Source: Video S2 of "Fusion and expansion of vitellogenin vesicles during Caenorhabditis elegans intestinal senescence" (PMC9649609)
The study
The authors use immuno-electron microscopy and fluorescence microscopy to ask how the structures that contain vitellogenin (yolk protein precursor) differ between young and older adult C. elegans hermaphrodites. Vitellogenins are made in the intestine, packed into vitellogenin vesicles (VVs), and secreted into the pseudocoelom, the body cavity, where they form yolk patches.

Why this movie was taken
It is part of the description of yolk in the pseudocoelom of living worms at different ages. The worm is a knock-in strain, vit-2::gfp; vit-6::mCherry, at adult day 6 (printed as "adut day 6"). Green is VIT-2::GFP and red is VIT-6::mCherry; yellow or orange is where both appear. The blue channel is not explained. Single panel. In the first frame white lines outline the pseudocoelom on both sides of the intestine, and labels mark the intestine and some VVs; the outlines and these labels are absent from the last frame. Scale bar 10 µm. Frame interval and total duration are not stated.

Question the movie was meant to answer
What does the yolk protein in the pseudocoelom look like at this age, and how does it behave over time in a living worm?

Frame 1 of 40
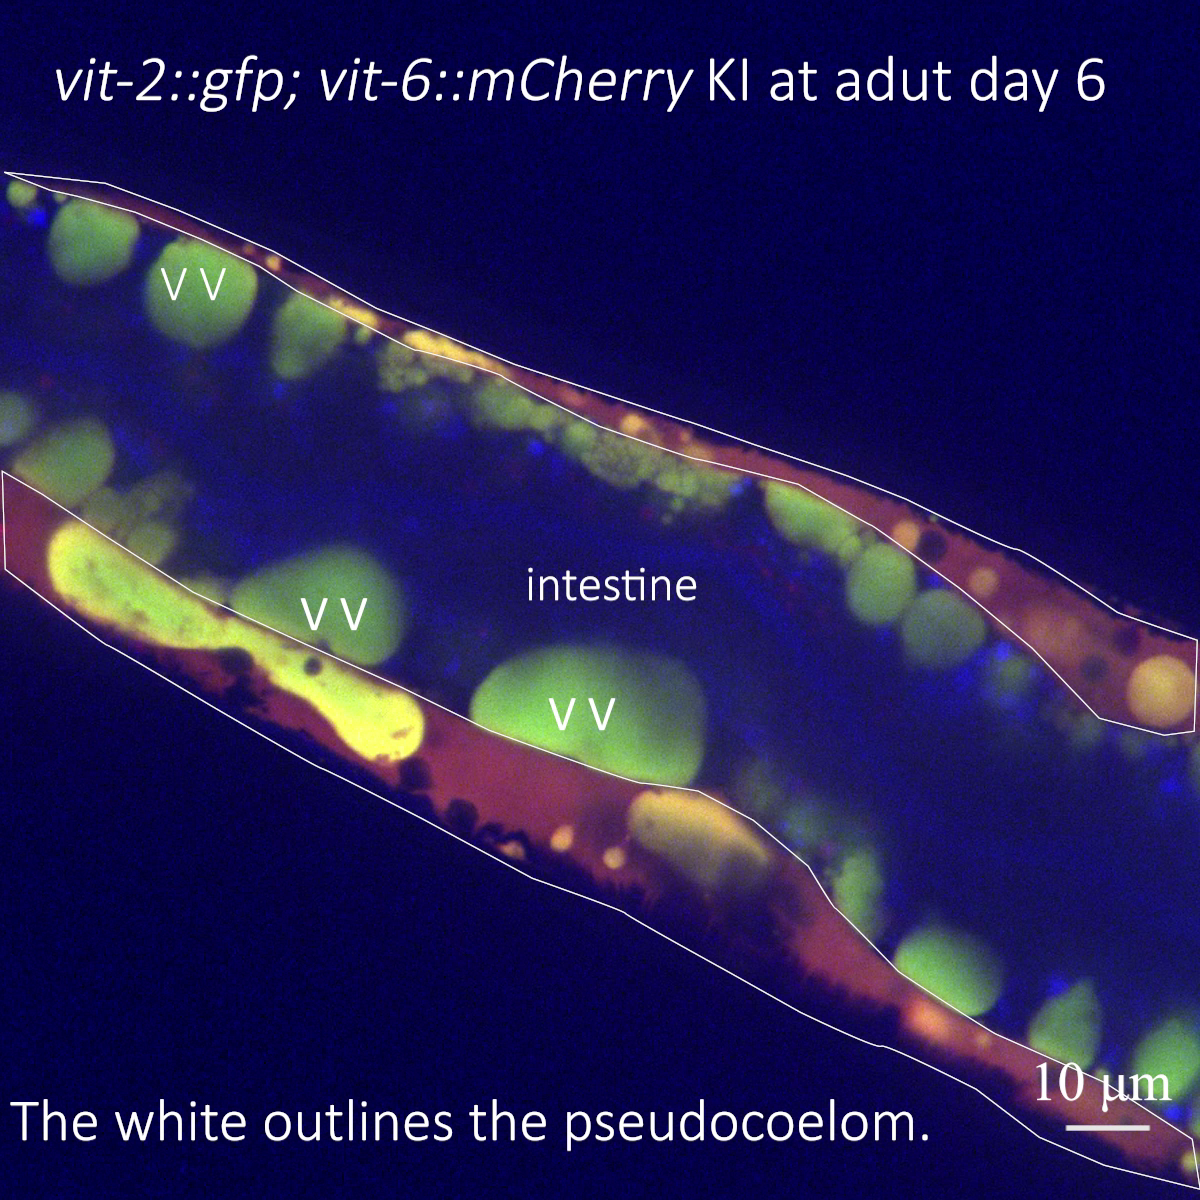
The intestine of this day-6 hermaphrodite makes vitellogenins, packs them into VVs and secretes them across its basal membrane into the pseudocoelom. In younger, fertile worms, oocytes take up this yolk by RME-2-mediated endocytosis. Once self-fertility wanes, synthesis is known to outlast that demand, so yolk builds up in the body cavity [PMC6625598]. Tagging VIT-2 and VIT-6 together lets the movie ask whether the two proteins stay together after secretion, and whether pseudocoelomic yolk is fixed in place or mobile.

The worm is already heavily loaded with yolk. Intestinal cells hold VVs from small clustered vesicles to bodies more than 20 µm across, lined up along the basal side next to the cavity, as expected of a secretory store. VIT-2::GFP is several times brighter in these VVs than in the body fluid, whereas VIT-6::mCherry is about equally bright in both (without a single-label control, some GFP bleed-through is possible). Outside the gut, VIT-6::mCherry fills the pseudocoelomic fluid diffusely, while discrete patches are brightest for both proteins. The fluid is therefore poor in VIT-2 rather than the VVs empty of VIT-6. VIT-6 is known to be cleaved after it leaves the intestine [PMC6625598], so a soluble tagged fragment is one guess. Smooth, rounded edges and a necked, elongated patch suggest a liquid-like yolk phase, though a still frame cannot show flow. The dark round inclusions exclude both proteins and are possibly lipid droplets.

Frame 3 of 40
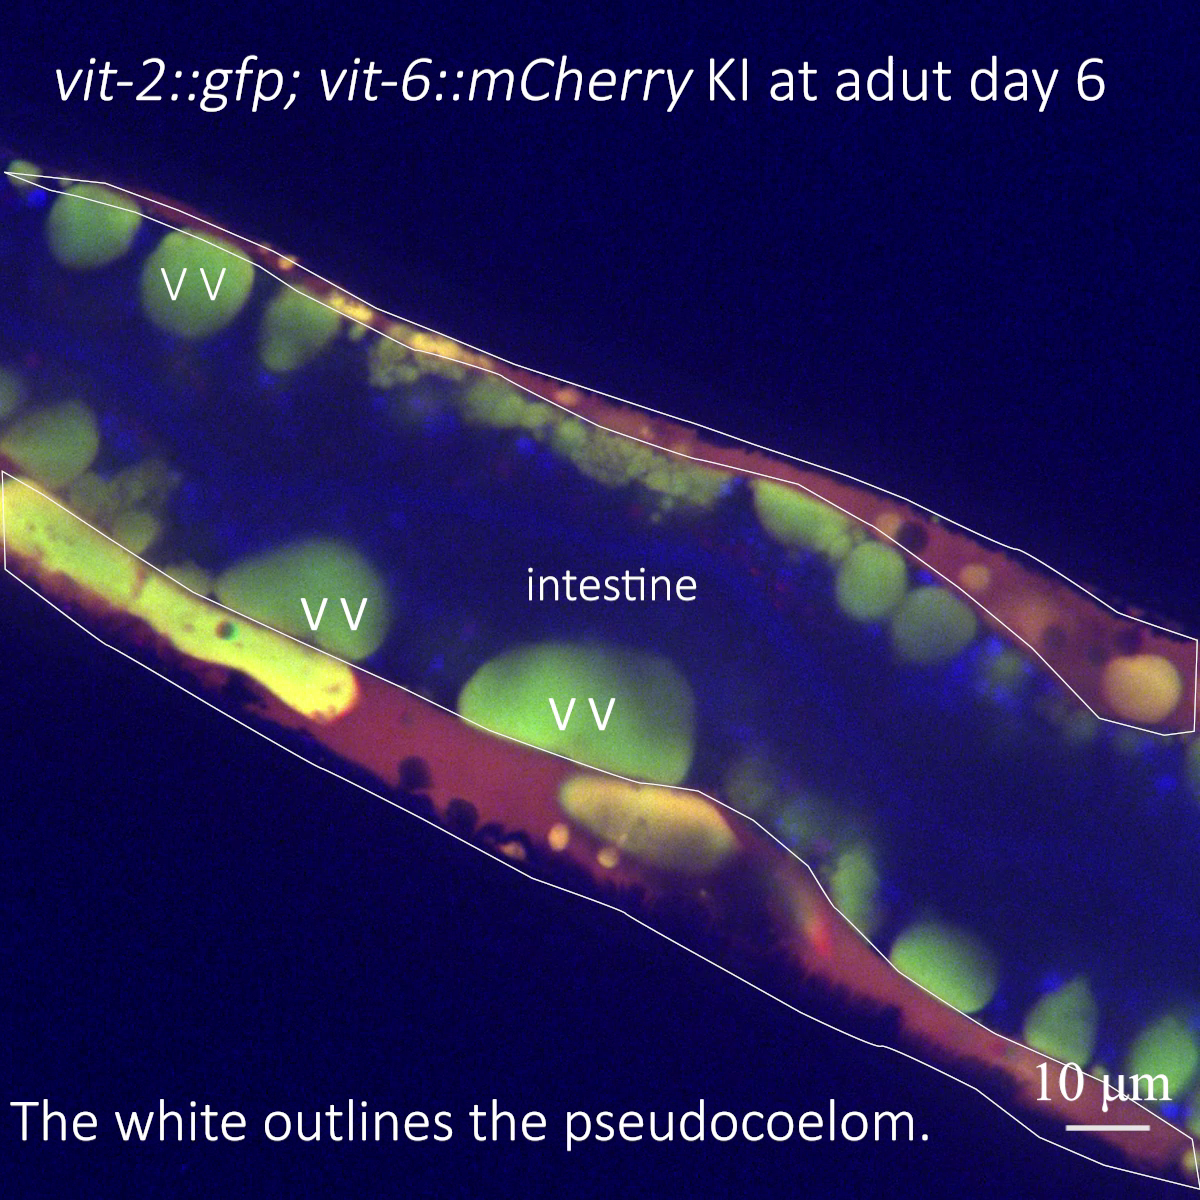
The pseudocoelomic yolk is mobile: the body fluid carries whole patches along the gut. On one side, the large VIT-2/VIT-6 patch and its smaller neighbour both slid about 8 µm in the same direction, while the intestinal VVs shifted only 1-2 µm. Whole-worm movement therefore cannot explain the slide. Small droplets and dark bodies near the body wall barely moved, so they may be attached or lie in slower fluid, and patches across the gut moved much less.

The large patch also deformed. Its neck broadened, a thin cleft appeared near that site, and its dark inclusion travelled farther than its trailing end, so the interior shifted as well. This strengthens the case for a soft, probably viscous liquid phase that stays distinct from the VIT-6-rich fluid. Body-wall or gut movements probably squeeze the fluid along. The offset VIT-6::mCherry fringes may reflect motion between channel exposures rather than protein separation.

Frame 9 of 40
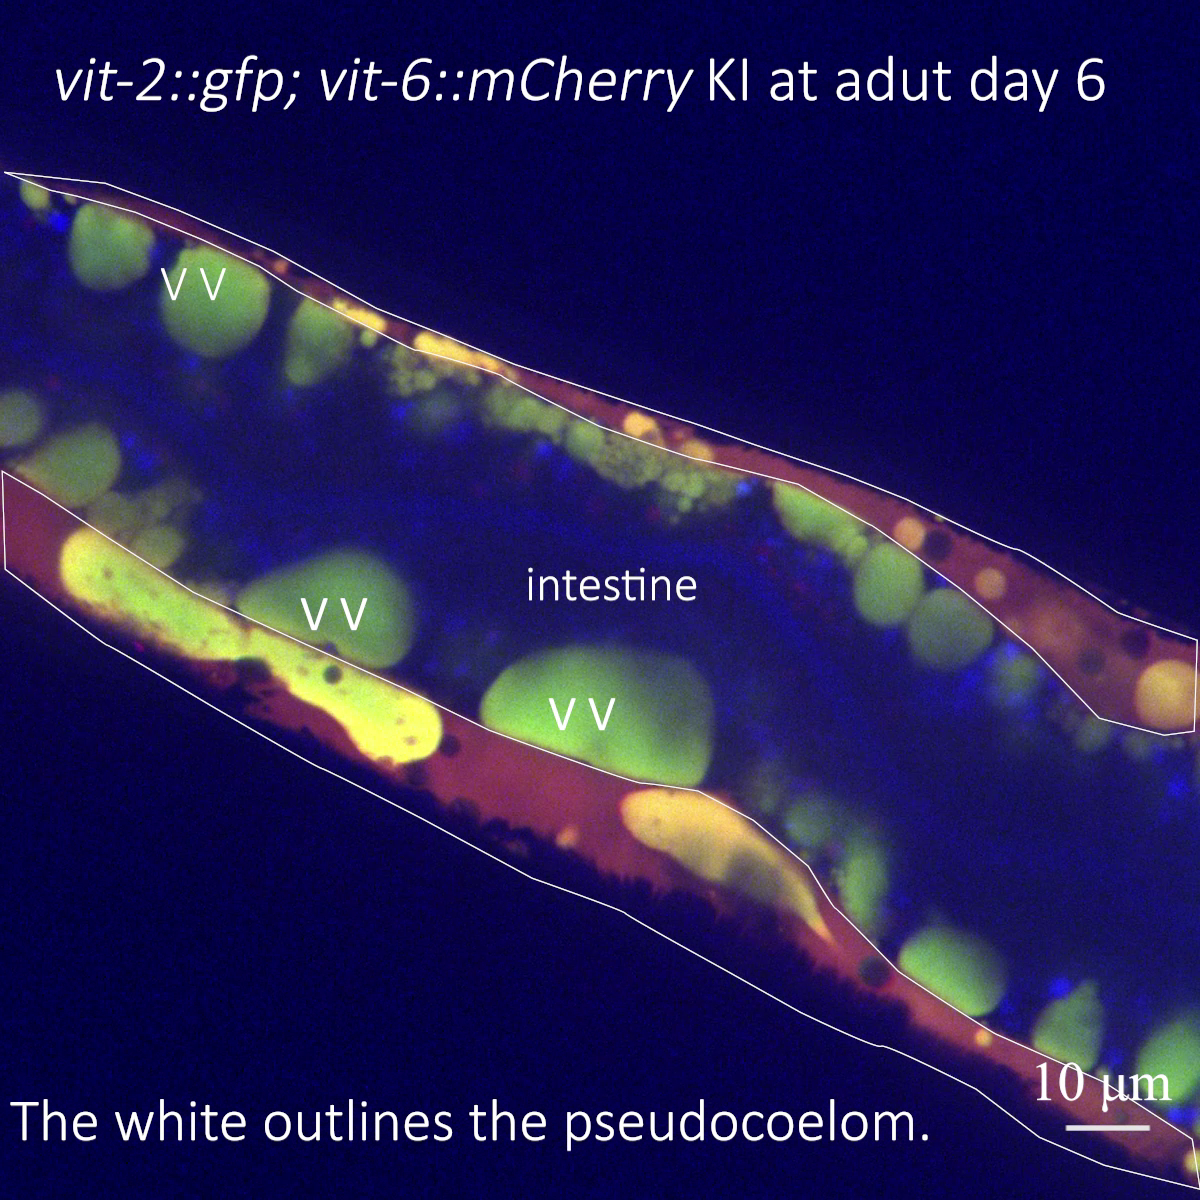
The body fluid reverses and carries the yolk back toward where it began. The large VIT-2/VIT-6 patch first slips about 2 µm farther the old way, recovers, then surges. Its leading end, which faces the smaller patch, gains about 11 µm overall, mostly late, against about 3 µm for the intestinal VVs, so most of the return is flow past the gut. Uneven squeezing of the body fluid by body or gut movement probably drives it; steady diffusion would not give this pattern.

The smaller patch probably takes in a yolk droplet. Of the two droplets beside the body wall, the one nearer the patch vanishes as the patch slides over it; a nub projects from the patch at exactly that site, then smooths away and leaves the site empty. Liquid yolk would coalesce like this, and droplet fusion is marked in the authors' companion movie of a day-5 vit-2::gfp vit-3::mCherry worm. The other droplet stays nearly still, consistent with attachment. The patch then tapers into the narrow passage beside the gut, where it may have merged with material ahead, though overlap in depth could look the same.

The large patch stays in one piece. Its rounded trailing end comes into view, and its cleft region narrows to a waist beside dark bodies near the body wall. Across the gut, the round patch moves little more than the VVs, so flow differs between the two sides.

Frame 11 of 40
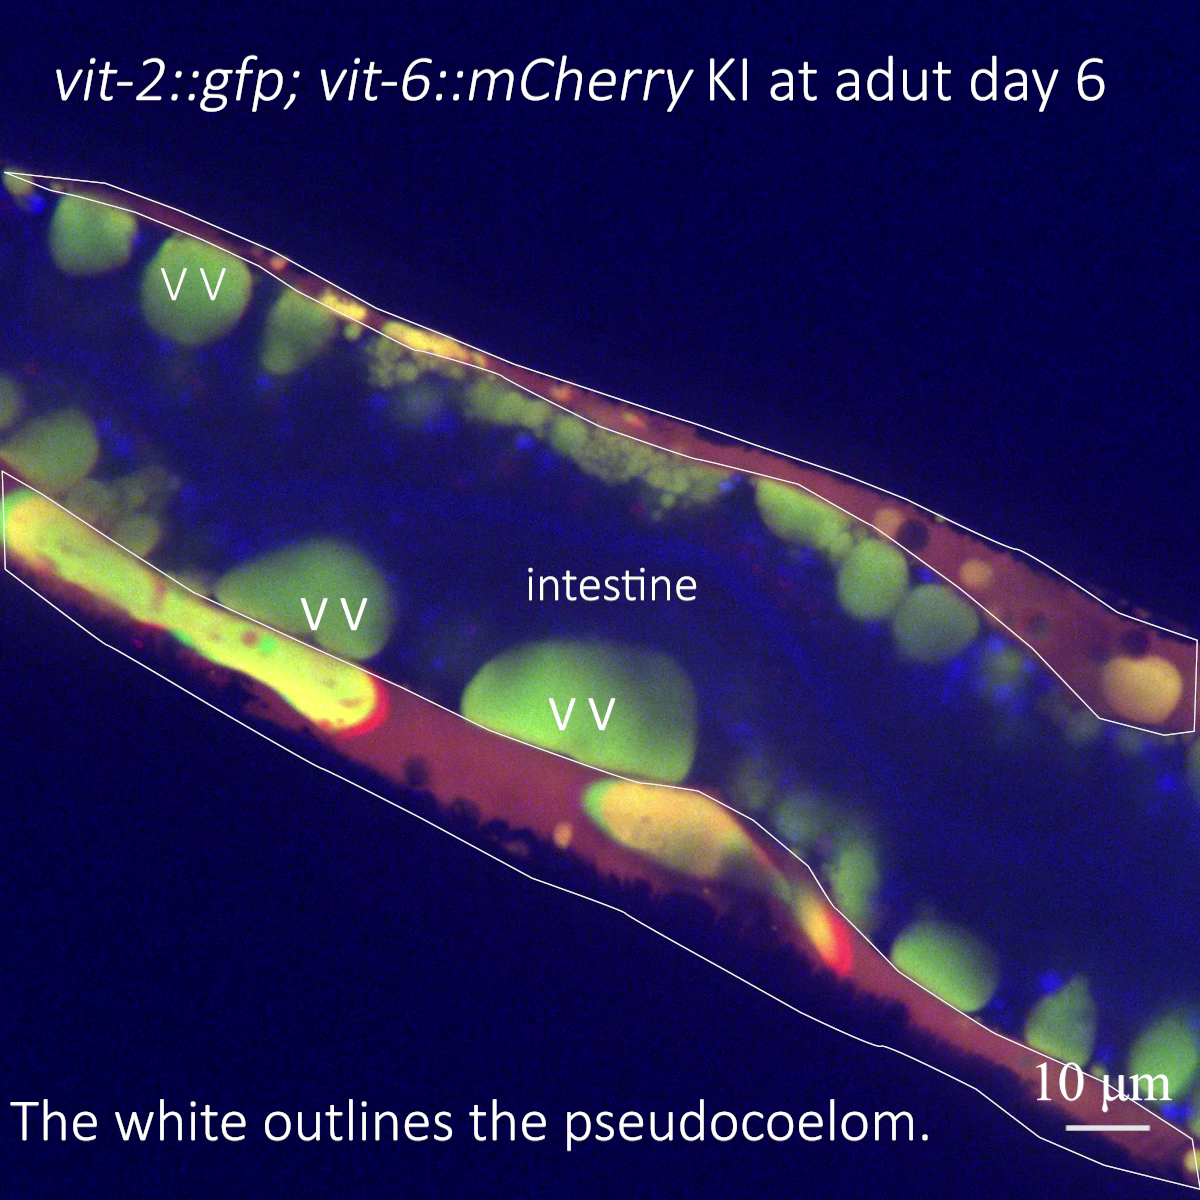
The body fluid reverses again: one pulse drives yolk back along the gut, so this transport looks like sloshing rather than steady flow. The large VIT-2/VIT-6 patch loses about 8 µm at its leading end, while the intestinal VVs shift about 2-3 µm the same way. A droplet by the body wall stays put, consistent with attachment there.

The patch moves unevenly but stays whole. Its cleft and dark inclusion retreat about 9-11 µm, slightly farther than the leading end, and its waist smooths out, as expected of a soft, probably viscous liquid. The smaller patch retreats at its rear while a thin strand links it to VIT-rich material in the narrow passage, either stretched yolk or a neighbour carried back.

VIT-6::mCherry fringes the front ends and VIT-2::GFP the rear ends, and the inclusion's hole is offset likewise. This supports motion between channel exposures, not separation of the proteins.

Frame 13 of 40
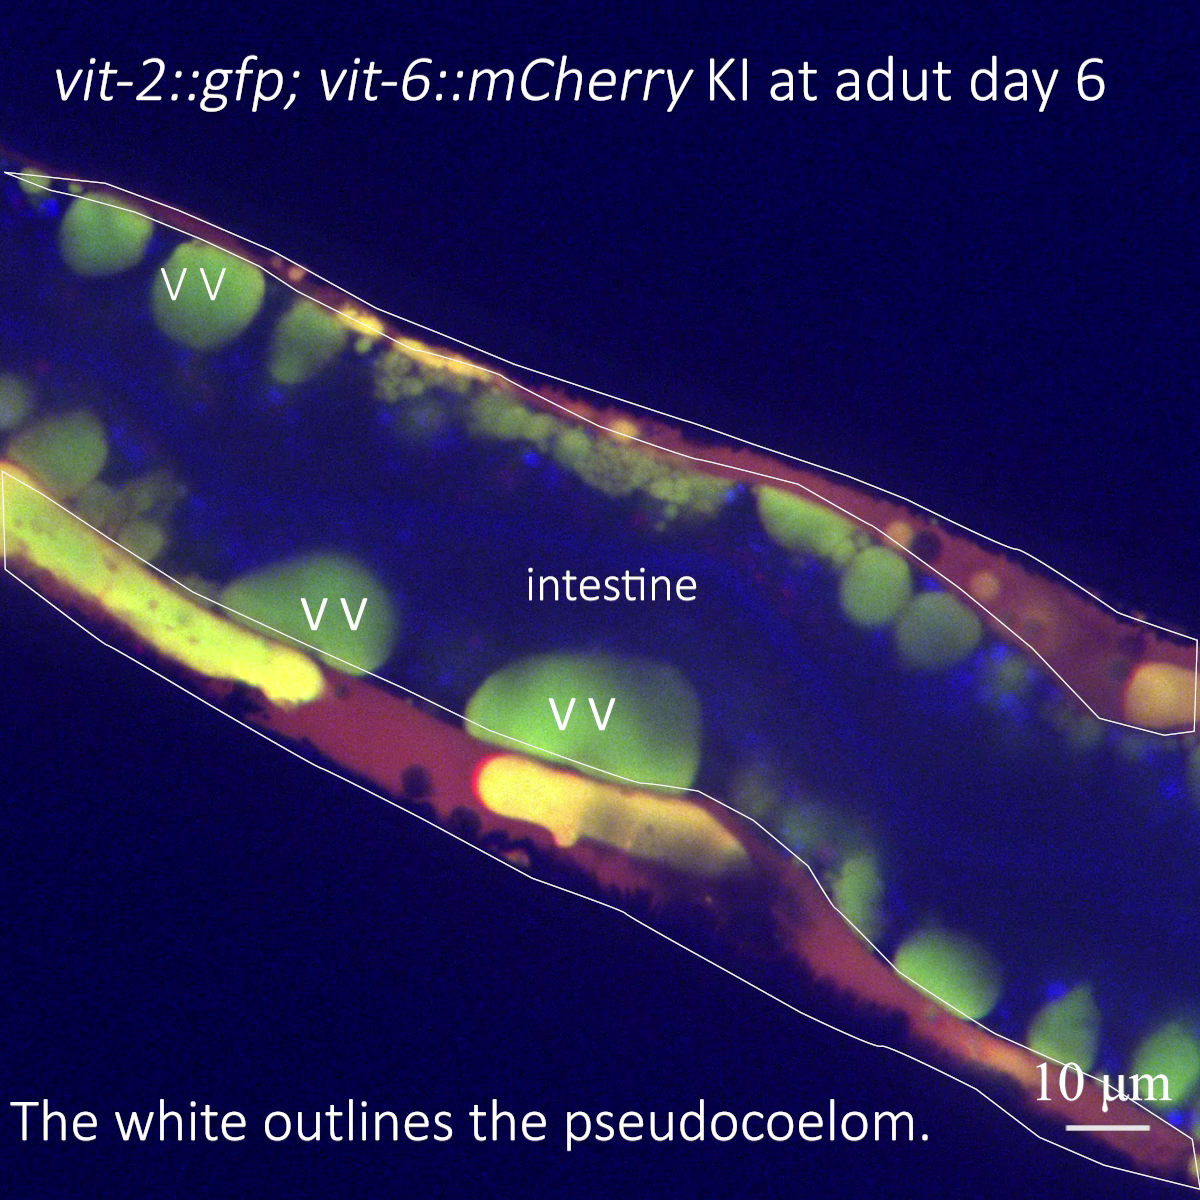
The backward slosh continues, and it moves yolk unevenly within one channel. The smaller VIT-2/VIT-6 patch retreats about 13-15 µm at its rear end and the large patch about 7-8 µm at its leading end, narrowing the fluid gap between them from about 27 to 20 µm. Intestinal VVs and the round patch across the gut move about 1 and 2 µm the other way. Opposing shifts on the two sides suggest that body or gut movement displaces fluid around the intestine.

The smaller patch's front end hardly moves, so its visible length grows from about 20 to 33 µm. Either soft yolk stretches or a hidden part slides into view; a sharp step from its bright rear to its dim front favours partial hiding. The rear becomes blunt and rounded, as a deformable liquid would. The droplet by the body wall now appears as a lobe on it, at the droplet's own site, as the first droplet did; fusion is probable, though contact or overlap could look alike. The strand is gone, either drawn in, broken or out of focus.

VIT-6::mCherry now fringes the smaller patch's opposite end, further evidence that fringes reflect motion. Because the fringes stayed identical while nothing moved, the earlier "pauses" are repeated images rather than real rest.

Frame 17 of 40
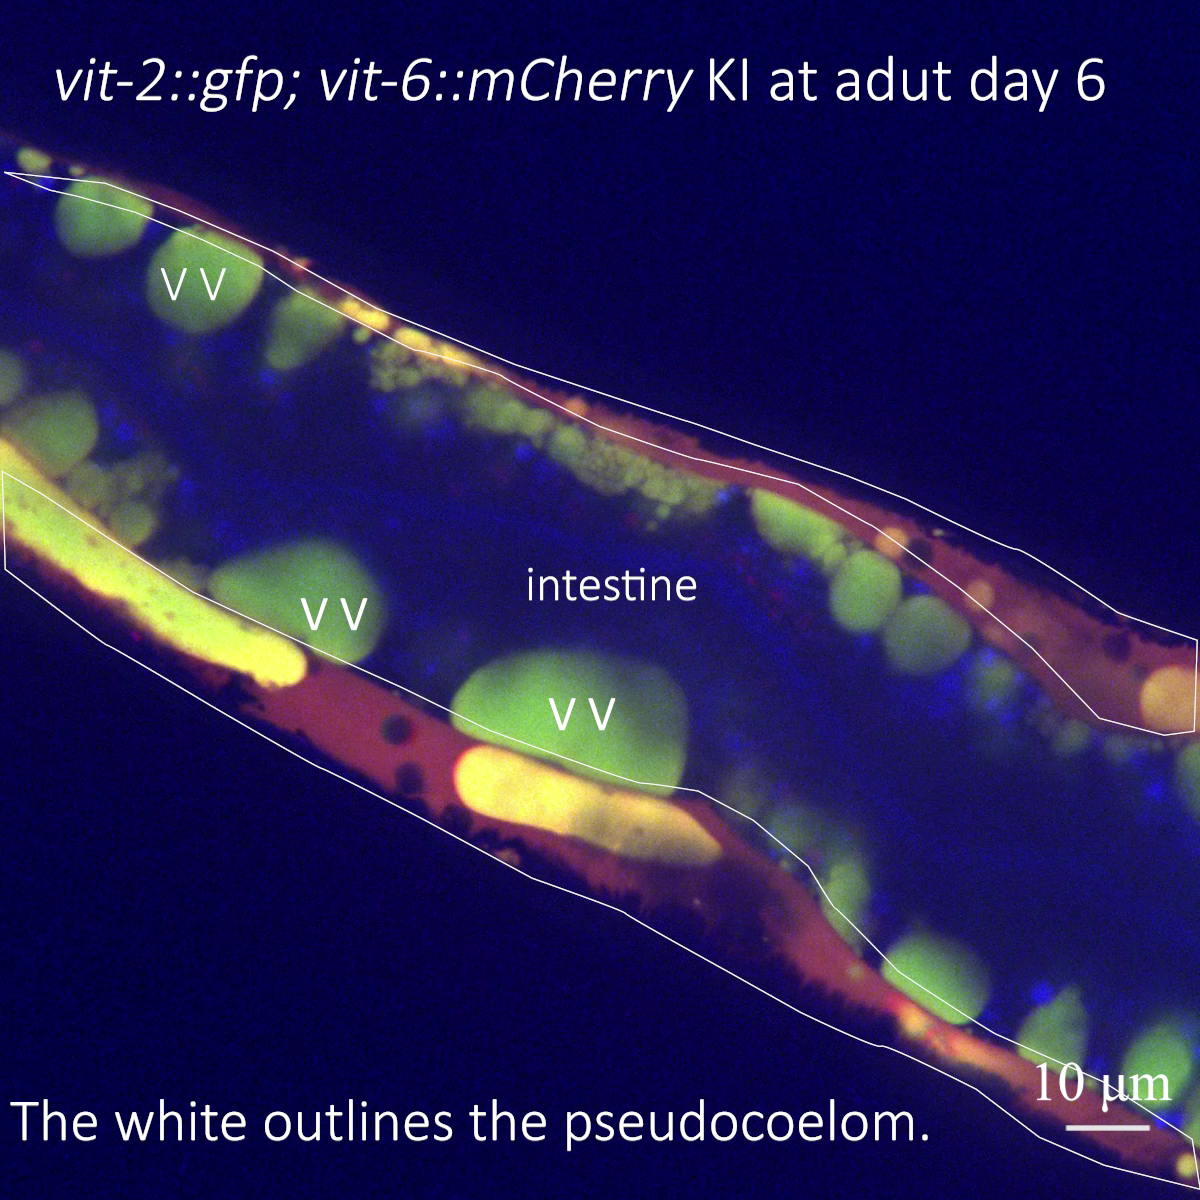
The body fluid oscillates: pseudocoelomic yolk moves briefly forward, then back, and gains almost no net distance. Both VIT-2/VIT-6 patches advance about 3 µm while the neighbouring VVs hold still, then retreat about 5 µm as those VVs shift about 2 µm the same way. Part of the retreat is therefore movement of the worm or gut. The VIT-6::mCherry fringe switches ends with each reversal, and the repeated images between steps again give no evidence of true rest. Across the gut, the round patch ends displaced the opposite way to nearby VVs, consistent with fluid redistributed around the intestine.

The smaller patch loses its lobe and regains a smooth margin with no obvious free droplet beside it, so coalescence is likely, though the droplet may have left focus. The large patch's cleft and inclusion reappear, then vanish, and a second dark body appears in the VIT-6-rich fluid. Sharper VVs and yolk beads suggest that the optical section shifted, so these need not be structural changes.

